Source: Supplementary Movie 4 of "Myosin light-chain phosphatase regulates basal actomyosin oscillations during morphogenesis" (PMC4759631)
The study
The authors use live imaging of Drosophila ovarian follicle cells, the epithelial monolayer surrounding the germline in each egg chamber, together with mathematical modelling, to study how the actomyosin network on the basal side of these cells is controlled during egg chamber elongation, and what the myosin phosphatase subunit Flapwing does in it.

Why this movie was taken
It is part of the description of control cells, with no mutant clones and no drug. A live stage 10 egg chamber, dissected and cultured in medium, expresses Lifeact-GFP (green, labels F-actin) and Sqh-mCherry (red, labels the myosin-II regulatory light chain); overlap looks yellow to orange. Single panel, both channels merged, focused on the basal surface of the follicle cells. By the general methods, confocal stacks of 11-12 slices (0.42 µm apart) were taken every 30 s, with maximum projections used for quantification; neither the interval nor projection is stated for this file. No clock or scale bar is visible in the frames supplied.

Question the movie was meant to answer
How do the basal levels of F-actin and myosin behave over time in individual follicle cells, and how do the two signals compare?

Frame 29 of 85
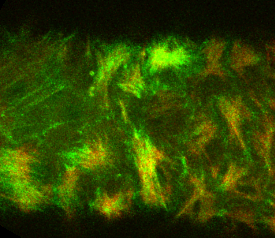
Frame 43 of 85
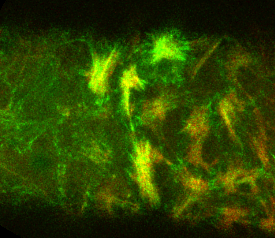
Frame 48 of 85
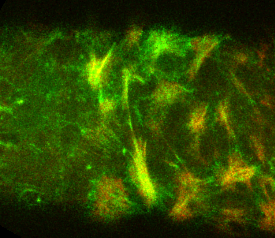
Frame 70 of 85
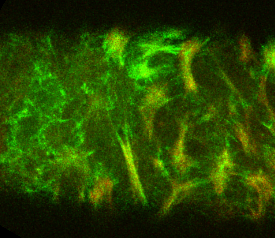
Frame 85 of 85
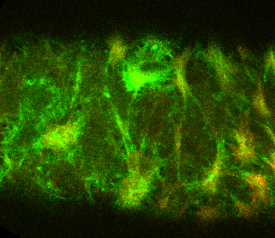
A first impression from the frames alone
Loss of basal pulsing appears to advance across the epithelium as a slow front, with later re-entry behind it. Seen: the corner cell stops after about frame 30 and the fan-bearing cell after about 34. The lower central cell loses its broad central patch after about 56, the tailed patch thins after about 53, and the formerly forked bundle fades by about 80, while cells further away keep pulsing. The order follows position, so this looks like a moving border more than one region switching off. Isolated patches re-form behind it at about frame 68 and in frames 82-85. Inference: a developmental or mechanical state may be spreading from cell to cell. Established: basal pulsing depends on stage and position. A progressive tilt of the basal surface is the main alternative.

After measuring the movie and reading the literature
Rhythmic cell squeezing stops on one side first
In one cultured fly egg chamber, three of three measured cells on the left stop their rhythmic myosin pulses about midway through the movie while cells to the right continue, and one of the three later restarts; whether the stop then spreads inward as a front is not established, and a 2024 paper already describes a spreading loss and return of such pulses.

The key test for a front came out weak. When tiles follow tissue drift, the left side stops pulsing earlier than the rest, but the middle and right do not differ (median last peak 33.5, 66.5, 67.5 at prominence 12). Permuting columns gives p 0.01-0.12 across five thresholds, and nothing below 0.05 without drift following. Ten hand-placed cells give a rank correlation with position of 0.55 (p 0.10), or 0.73 if later returns are set aside, a choice made afterwards; one right-hand cell breaks the order. Tests that could settle it, z-stacks, cell outlines and a marked posterior pole, are unavailable.

What is seen is narrower. Basal follicle cells in this stage 10 egg chamber pulse about every ten frames. Three of three measured cells on the left have their last regular myosin pulse at frames 30-34; two stay silent to frame 85 and one resumes weakly at 68 and 76. Myosin fluctuation at the far left falls from 11.1 to 2.4-2.8, while x 184-230 hardly changes. The diffuse myosin signal is kept, so bleaching is not the cause. Cells further in have their last clear pulse at ~60-69, later than first reported, but the file then has only 16-25 frames left and a focus jump at 64-65 lies in that window.

Lifeact tells a mixed story. Its fluctuation on the left roughly halves, but its last peaks show no left-first order. Protrusions are visible on the left late, yet normalised fine structure rises only ~25 frames after the stop, and equally at the far right. I therefore no longer count it as a left-specific switch.

A 2024 paper I opened, PMC11001887, describes stage 10B-12 follicle cells losing basal pulse strength while forming random protrusions, entering sequentially from the posterior, and recovering. This chamber may be an early example, with the left end posterior; that is inference, at about 0.5. A single region switching off, or culture decline, remains possible. Spread from cell to cell is untested.

None of four independent movies shows the stop, although they are short or unoriented. Figs 4, 5, 7 and 8, the supplementary PDF and the text read describe sustained pulsing and do not mention stopping; Supplementary Fig. 2 was not supplied.

Verdict: a real regional arrest in one chamber, with a moving front unproven and the likely phenomenon already in print. Grouped stopping, in three cells, is all that might be new.

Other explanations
(1) One region switching off, without a moving border: ~0.5, the simplest reading of a check (left differs, middle = right). Against: hand ROIs at x 105-128 stop after the left ones and before the bundle, but R2 breaks the order.
(2) Culture decline or phototoxicity from one side: ~0.2. For: ex vivo, bright actin blobs, late fine-actin rise at both ends. Against: one of three left cells resumes; the right keeps pulsing.
(3) Tilt or focus loss: ~0.12. For: nuclear-like dark discs on the left; no sharpness gain at the moment of the stop (0.096, 0.092, 0.097); jump at frames 64-65. Against: sharpness does not fall much, later rises; diffuse red intact; patches return. The decisive test, z-stacks, cannot be run.
(4) Rolling that replaces pulsing cells: ~0.1. For: up to ~50 px vertical drift at left. Against: most precedes frame 20.
(5) Photobleaching: <0.03.
These are judgements; (1) concerns geometry and can combine with the others.

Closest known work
Nearest, opened: PMC11001887 (Li et al. 2024). Same: follicle-cell basal myosin pulses reduce then recover at S10B-12; posterior cells lose network strength during a 0.5-1 h ruffling phase with random protrusions; entry is sequential, posterior to anterior. Differs: orientation known, n=20, 3 h, cell outlines; here one chamber labelled S10, orientation unmarked, sequence beyond the left unproven, protrusions not left-specific. Left as new: only the suggestion of abrupt, grouped stopping.
Also opened by keyword: PMC7263567 (integrin mutant cells have actin-rich protrusions and weaker basal actomyosin) and PMC5399299 (adhesion controls basal oscillation S9-S10B); no stopping front in the passages read. PMC5865161 and PMC7174421 seen as abstracts only.

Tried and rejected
Front speed of 2.1-2.2 px/frame: rejected, a line fitted to a step; the border sits at x 62-84 from about frame 46 to 71 at two thresholds and jumps to 115 only at the third, last point. Uncorrected tile order: superseded by drift-following tiles with column permutation, which support left-versus-rest only at three of five thresholds. Protrusions as a left-specific replacement for myosin: rejected after mean-normalising. Raw red event counts keep low-contrast events on the left. Other movies, last peak vs x: s3 rho 0.14; s8 -0.19 (p 0.05); s9 0.11; s11 red -0.39 (p 0.015, short, right side already sparse), Lifeact -0.03; none is an advancing stop. Not possible: z-stacks, cell outlines, polarity.

